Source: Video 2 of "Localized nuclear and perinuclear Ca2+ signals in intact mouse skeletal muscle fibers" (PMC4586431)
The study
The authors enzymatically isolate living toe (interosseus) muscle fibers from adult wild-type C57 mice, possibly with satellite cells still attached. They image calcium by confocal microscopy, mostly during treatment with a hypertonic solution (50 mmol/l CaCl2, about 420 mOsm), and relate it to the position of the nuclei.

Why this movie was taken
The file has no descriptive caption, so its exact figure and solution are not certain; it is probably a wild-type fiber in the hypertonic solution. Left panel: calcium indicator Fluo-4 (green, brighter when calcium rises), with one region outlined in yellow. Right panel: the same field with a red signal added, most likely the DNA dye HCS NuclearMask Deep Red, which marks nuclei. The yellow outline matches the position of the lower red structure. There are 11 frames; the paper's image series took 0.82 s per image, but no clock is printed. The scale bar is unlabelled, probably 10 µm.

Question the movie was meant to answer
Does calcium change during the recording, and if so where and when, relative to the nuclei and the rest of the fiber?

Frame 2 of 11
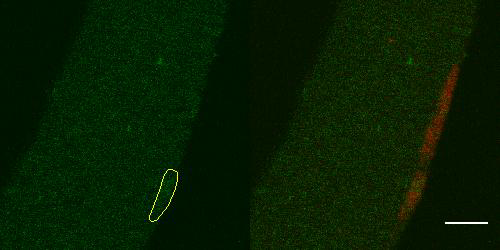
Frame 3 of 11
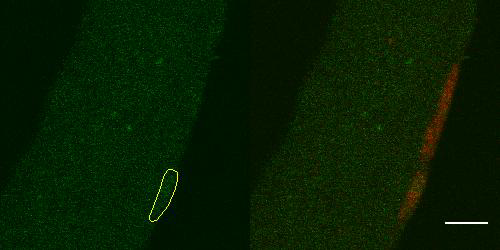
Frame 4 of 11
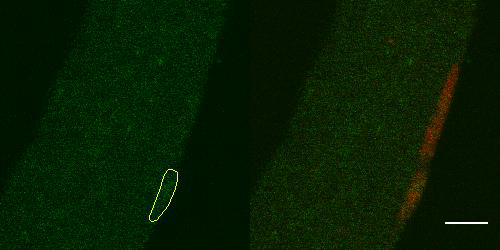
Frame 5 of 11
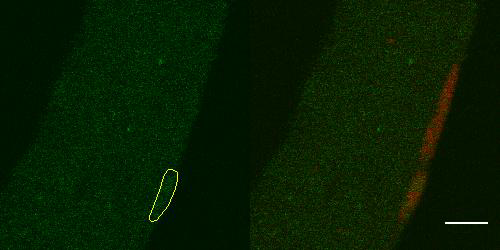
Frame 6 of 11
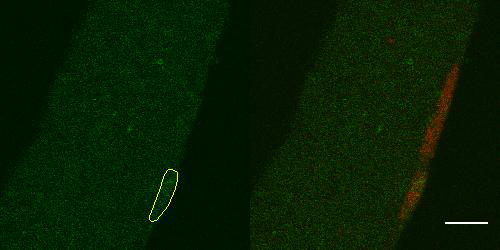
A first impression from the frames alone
Calcium transient confined to one pole of one nucleus. Fluo-4 rises in only the upper part of the outlined nucleus (about 1.2x the frame 1 level over frames 2-5, about 1.5x in the upper half at frames 6 and 8, about 1.8x at frame 9, near baseline at 11). The nuclear dye stays steady and the wider cytoplasm stays flat. The unlined right panel shows the same rise, so the drawn outline does not create it. Free calcium should even out along a nucleus of this size within a few images, so a gradient held at one end implies a source that stays on there. Candidates (inference) are nuclear envelope or adjoining SR, perinuclear Golgi/ER, or a cluster of mitochondria holding Fluo-4 at the nuclear pole. In the last two cases the signal would not be nucleoplasmic at all. The active end is also the one facing the gap between the two nuclei, which the notes do not consider as a possible clue to the source.

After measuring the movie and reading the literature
Calcium flashes at one end of a nucleus
In one mouse muscle fiber under salt stress, calcium rises for a few seconds in one half of one of the two nuclei in view; the effect is real, but it is the very event the authors show and plot in their own paper.

Three things cannot be tested here: the depth of the signal, which cell owns the nucleus, and which membrane or channel releases the calcium. No z-stack or marker exists for this field.

What is seen is clear, in one nucleus of the two in view. Fluo-4 rises in the end facing the neighbouring nucleus. Relative to frame 1 the two quarters at that end reach 1.82 and 2.13 at frame 9; the far quarter never exceeds 1.12, and the one between reaches 1.44, so confinement is strong but not absolute. The DNA dye, wide cytoplasm and other nucleus are flat, nothing moves, and cytoplasm just inward of the active half does not follow. In the unlined panel the end-to-end contrast is twice the largest of 388 overlapping placements elsewhere. Frame 1 is a trough; against the median the peak is only +0.24 before background subtraction.

It is not new. Figure 2A of the source paper shows this nucleus with the hot region at the same end, 2B outlines it and 2C plots it. My trace matches that plot with a correlation of 0.98 over 11 points read by eye. The supplement presents the movie as an example of a localized nuclear signal, and the discussion covers internal nuclear membranes, mitochondria, diffusion and satellite cells.

The source is inference. Release at the envelope or an adjoining membrane fits best, at about even odds. Cytoplasm directly above or below remains possible, because axial resolution is about 2 um and the published z-stack is of another fiber. The nucleus could belong to a satellite cell: Figure 7A shows one lying end-to-end with another nucleus at a fiber edge. The gap between the nuclei is not supported as the source. A gradient over several images could be a sustained source or repeated short openings.

In the other movies, one of two shows a similar event: Video 1 has a fixed focus in one nuclear-shaped compartment. In Video 3 calcium rises beside the nuclei, in neither of two.

One detail is not in print: early activity lies slightly inward of the tip and later flashes lie 1.2-1.5 um nearer it. Tested without those chosen frames, the evidence is only moderate (p = 0.02-0.03), frame 9 lights both zones, and no other movie repeats it. It is a lead for the raw data, not a finding.

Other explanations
1. Release in cytoplasm above or below the nucleus, blurred into the plane (about 0.25). For: axial resolution, no z-stack here, authors do not exclude diffusion from the myoplasm. Against: the excess keeps within the nuclear width and cytoplasm beside it does not follow. Neither excludes a source directly above or below.
2. Nucleus of an attached satellite cell (about 0.25; a question of which cell, so it can be true together with any site). For: shorter nucleus at the fiber edge, in line with a longer one, as in Figure 7A; no CD34 marker here. Against: NLCSs also occur in unmarked nuclei (two fibers) and in two central nuclei, but those are other nuclei.
3. Mitochondria or Golgi holding Fluo-4 (about 0.1). No marker. A fixed dye pool would not fall to baseline at the pole between frames 9 and 10; organelle Ca2+ changes remain possible.
4. Outline, compression, motion or noise (below 0.02). Unlined panel and luma agree, no movement, right-panel null exceeded. Colour-block artefacts exist in the red.
5. Source in the gap between the nuclei (below 0.05). Gap 8.9-14.1, 13.9 at frame 9 but 14.1 at frame 11, when the nucleus is quiet.
The first reader's argument that a lasting gradient needs a source that stays on is not decisive: repeated short releases look the same at 0.82 s per image.

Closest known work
PMC4586431 (source, opened throughout): same event, nucleus and trace. Left as new: at most the split into sub-polar and polar activity, which is not established.
PMC3599436 (opened in passages): review of nucleoplasmic reticulum and subnuclear Ca2+ control by InsP3R and RyR; same kind of mechanism, no adult muscle fiber data in the passages read.
PMC3920331 (opened in passages): satellite cells on FDB fibers; relevant to that rival, no subnuclear transient in the passages read.
PMC10977986 (opened in passages): nuclear-targeted GCaMP in C2C12, wide-field; no localized nuclear event in the passages read.
PMC2575405 (abstract only): osmotically provoked Ca2+ release events in intact mouse fibers; the part shown does not mention nuclei.
PMC4957432 (abstract only): model of autonomous perinuclear Ca2+ patterns.

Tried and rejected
Outline or codec artefact: rejected. Fiber movement: rejected, at most 0.05 px. Nucleus-wide rise: rejected, quarter 4 at most 1.12. Rise shared with the other nucleus or cytoplasm: rejected. Source in the gap between nuclei: not supported. One fixed footprint that only changes brightness: disfavoured at p = 0.02-0.03, not rejected firmly. Measurement of the uncompressed TIFF series: not possible. Literature for a two-site subnuclear event in muscle: seven searches, none found; the search covers titles and abstracts of open papers only.

